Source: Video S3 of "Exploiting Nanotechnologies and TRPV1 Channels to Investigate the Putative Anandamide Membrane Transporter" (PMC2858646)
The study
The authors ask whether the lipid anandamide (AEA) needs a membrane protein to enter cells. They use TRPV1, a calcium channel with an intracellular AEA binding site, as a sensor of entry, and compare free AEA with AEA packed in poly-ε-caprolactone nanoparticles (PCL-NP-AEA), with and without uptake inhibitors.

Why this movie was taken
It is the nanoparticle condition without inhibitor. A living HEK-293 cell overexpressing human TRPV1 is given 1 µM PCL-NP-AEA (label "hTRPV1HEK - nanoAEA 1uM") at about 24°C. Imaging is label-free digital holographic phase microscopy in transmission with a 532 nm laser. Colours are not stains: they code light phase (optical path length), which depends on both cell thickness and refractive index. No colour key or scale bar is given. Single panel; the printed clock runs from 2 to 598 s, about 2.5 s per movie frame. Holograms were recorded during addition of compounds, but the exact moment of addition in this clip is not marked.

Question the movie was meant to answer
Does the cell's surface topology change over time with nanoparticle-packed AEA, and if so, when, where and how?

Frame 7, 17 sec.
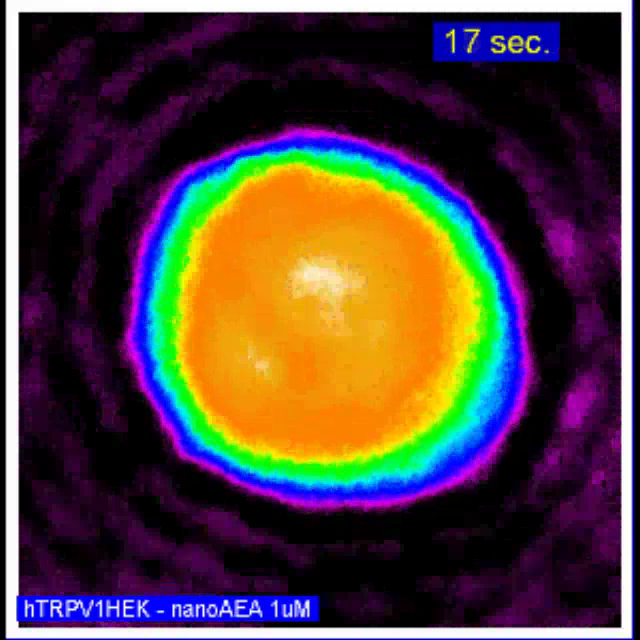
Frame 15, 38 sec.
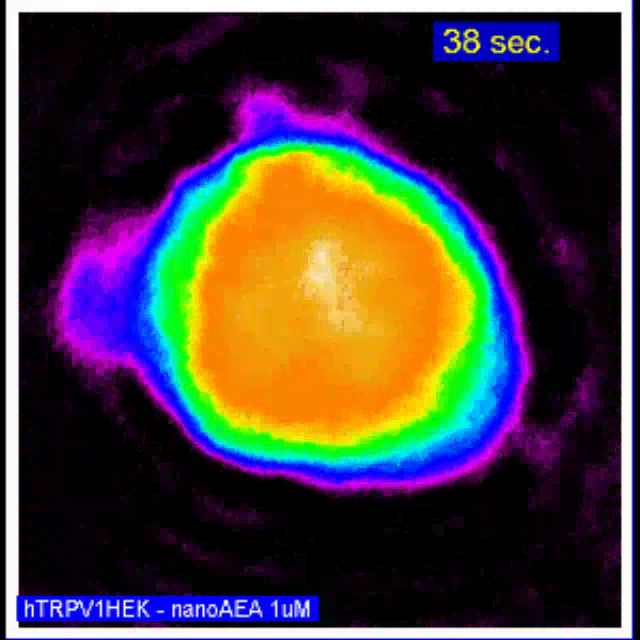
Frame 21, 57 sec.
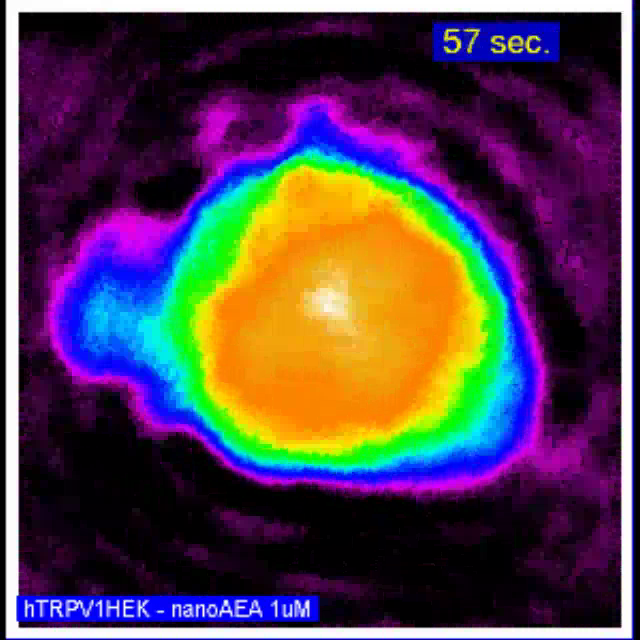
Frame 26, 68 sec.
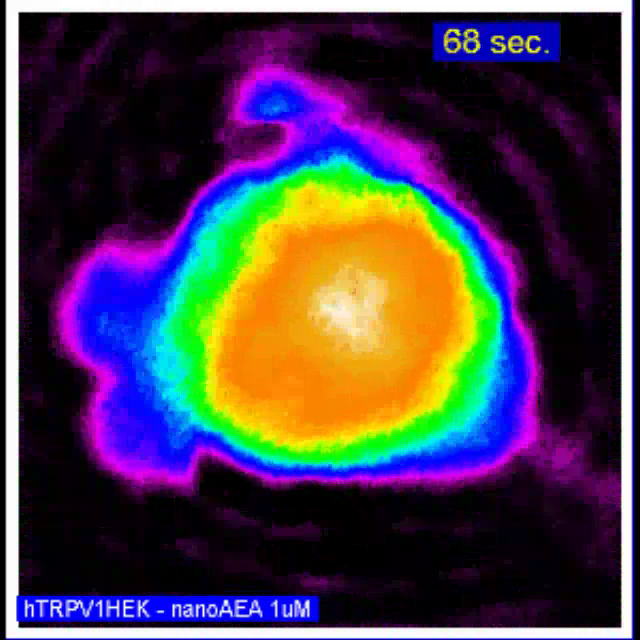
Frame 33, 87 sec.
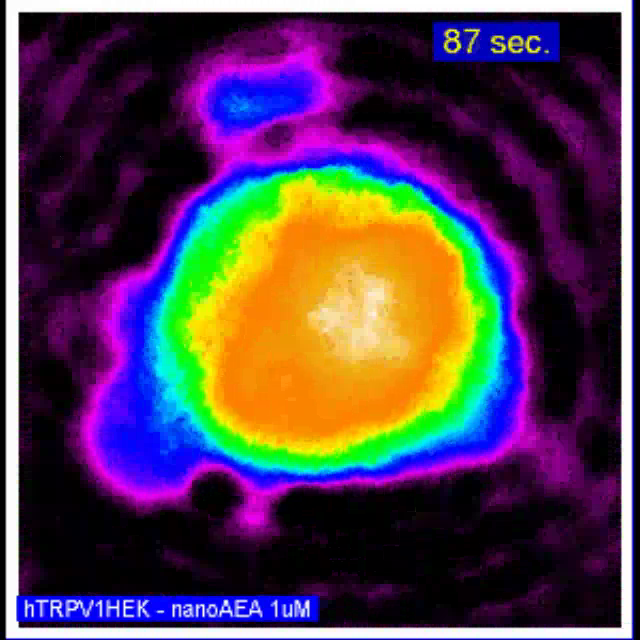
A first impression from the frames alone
Successive outgrowths march around the margin in one direction, like a limited circus movement. Seen: an upper bulge comes first (faint from about 27 s, distinct by 33 s). A flank lobe follows at 33-38 s, then a second lobe at the lower base of the first (58-63 s), then a stub on the lower margin (by 82 s). Each new outgrowth opens farther round in the same sense. The second lobe has a sharp notch at its forward edge at 68-73 s, while the first lobe collapses behind it. Established: in some blebbing embryonic cells, blebs travel round the periphery (circus movement), with membrane tearing off the cortex ahead and cortex re-forming behind. Inference: detachment may spread sideways here rather than occur at independent weak spots. That would also explain why the first flank bleb shrinks while its neighbour fills. Four events in one cell could still be chance, and the steps are discrete rather than a smooth wave.

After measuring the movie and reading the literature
Neighbouring swelling opens as first flank swelling shrinks
On one side of a drug-treated cell, a second membrane swelling opened directly beside the first and the first then shrank, but the swellings around the whole cell edge did not appear in a single one-way march.

When TRPV1 lets calcium into a HEK cell, its membrane pushes out lobes. The first reader saw four of these march one way around the cell edge and proposed a limited circus movement. Two things speak against that at once. The four are only 4 of 6 margin events, and the other two break the order. And the decisive test, a membrane and actin marker in many cells, cannot be run here. What remains is a real one-way step on one flank of one cell.

The four outgrowths are genuine. With flanking background subtracted, the top rises at 32 s, the left lobe at 33 s and the second flank lobe between 58 and 62 s; the lower stub follows at about 82 s, though the stricter measure dates it to 92 s. But a tuft on the far side, at the lower-right corner, grows from 38-39 s, before the second flank lobe. A second upper protrusion opens together with that lobe and swings the opposite way, then back. Top and left start one frame apart. Four random sites would be in cyclic order one time in three.

On the left flank the succession holds. The compound lobe's front moves from 190 to 229 degrees between 38 and 77 s; its rear moves from 161 to 196 degrees between 48 and 92 s. The first lobe shrinks from 11,021 to 530 pixels while its neighbour fills to 8,364; thresholds barely change this except at the highest cut. Yet each lobe stays near where it opened, and the first was already shrinking before the second expanded. This is a hop between two touching sites. Sideways detachment and pressure release into a neighbouring weak site both fit, and neither has been tested.

In S4, with inhibitor, one right-flank lobe also gives way to its neighbour, but clockwise, while the upper margin spreads counter-clockwise and other sites open separately. In S1, swellings arise together at corners bearing thin processes. S2 misses its onset. So a march repeats in 0 of 2 scorable movies, and a local hand-over in 1, without a preferred direction.

The paper reports the extrusions, their calcium and TRPV1 dependence and the time to the first, but no spatial order in the passages and Figs 2, 3 and 8. Bleb growth by progressive detachment is already modelled (PMC5709380); calcium fall in retracting blebs is described (PMC7817837). No open paper on circus movement was found, so that comparison rests on general knowledge. I score this as a small example of known bleb behaviour.

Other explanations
1. Limited circus movement, one front travelling top to left to bottom: about 6%. For: four selected events in angular order; flank edges move one way; ccw spreading of the upper margin in S4. Against: 2 of 6 events break the order; no event between about 130 and 153 deg separates top from left at onset; centroids do not travel; four random sites are cyclically monotone one time in three; S4 spreads both ways at once.
2. Independent neighbouring blebs with pressure or volume released from one to the next: about 22%. For: lobe 1 shrinks before lobe 2 expands; both lobes stay put; a notch separates them; S4 also hands over in the opposite sense. Against: broad join, second starts at the edge of the first. The movie cannot separate this from sideways detachment.
3. Whole-cell contraction pushing fluid to the flank: contributory. For: radius at 270 deg falls from 182 to 156 px as the flank fills. It does not by itself set a direction.
4. Imaging artefact (phase halo, colour steps, compression, background flicker): about 3% for the lobes; more for faint tufts. The dark spot between lobe 2 and the stub is at background level.
5. Debris or particle aggregate: possible for the detached-looking upper spot only.

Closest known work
Nearest opened: PMC5709380 (passages) models blebs growing by progressive membrane-cortex detachment at intermediate weakened-cortex size and cites bleb nucleation by membrane peeling. Same: sideways detachment as a mechanism. Differs: single-bleb treatment in the passages read. Left as new: only a one-cell, label-free timing of a second lobe opening beside a shrinking first, with a similar hand-over in S4.
PMC2858646 (source; opened): same cells and extrusions, timing to the first one only.
PMC7817837 (opened, passages): Ca2+ is high in expanding blebs and falls in retracting ones as cortex reassembles; no direction in the passages read.
PMC3989058 (opened, passages): review; pressure relief by one bleb reduces others in some cells, not in M2 cells; bears on rival 2.
PMC5532237 (abstract only): bleb sites predicted by cell shape in Dictyostelium.
PMC3443220 (abstract only): receptor-induced blebbing in HEK293.
Circus movement in embryonic cells is recalled knowledge; searches 21, 23, 29, 30, 31 and 36 returned no open paper on it, and PMC2242777 was not in the collection. The novelty call therefore rests partly on memory.

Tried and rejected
A first ring measurement returned empty values because the white movie border was filled as cell; fixed in a check. The outline-radius kymograph drops the upper blob when it detaches. In S4 the a check ring missed the right-flank lobes because they lie inside the mask left by the shrinking cell; remeasured against the moving core in a check, which changed my earlier count of local hand-overs from none to one. In a check several angles jump together at frame 92 (background flicker), so single-frame rises are not counted. Chance test: four ordered events give 1/3 (cyclic, either sense) or 1/12 (linear); the five including 327 deg are not in order. It assumes independent uniform sites and unselected events, so it is illustrative only. Earlier processes at the future sites in this movie: slight pointed margins at top and left from 22-28 s, inconclusive. S1 was inspected by eye only.

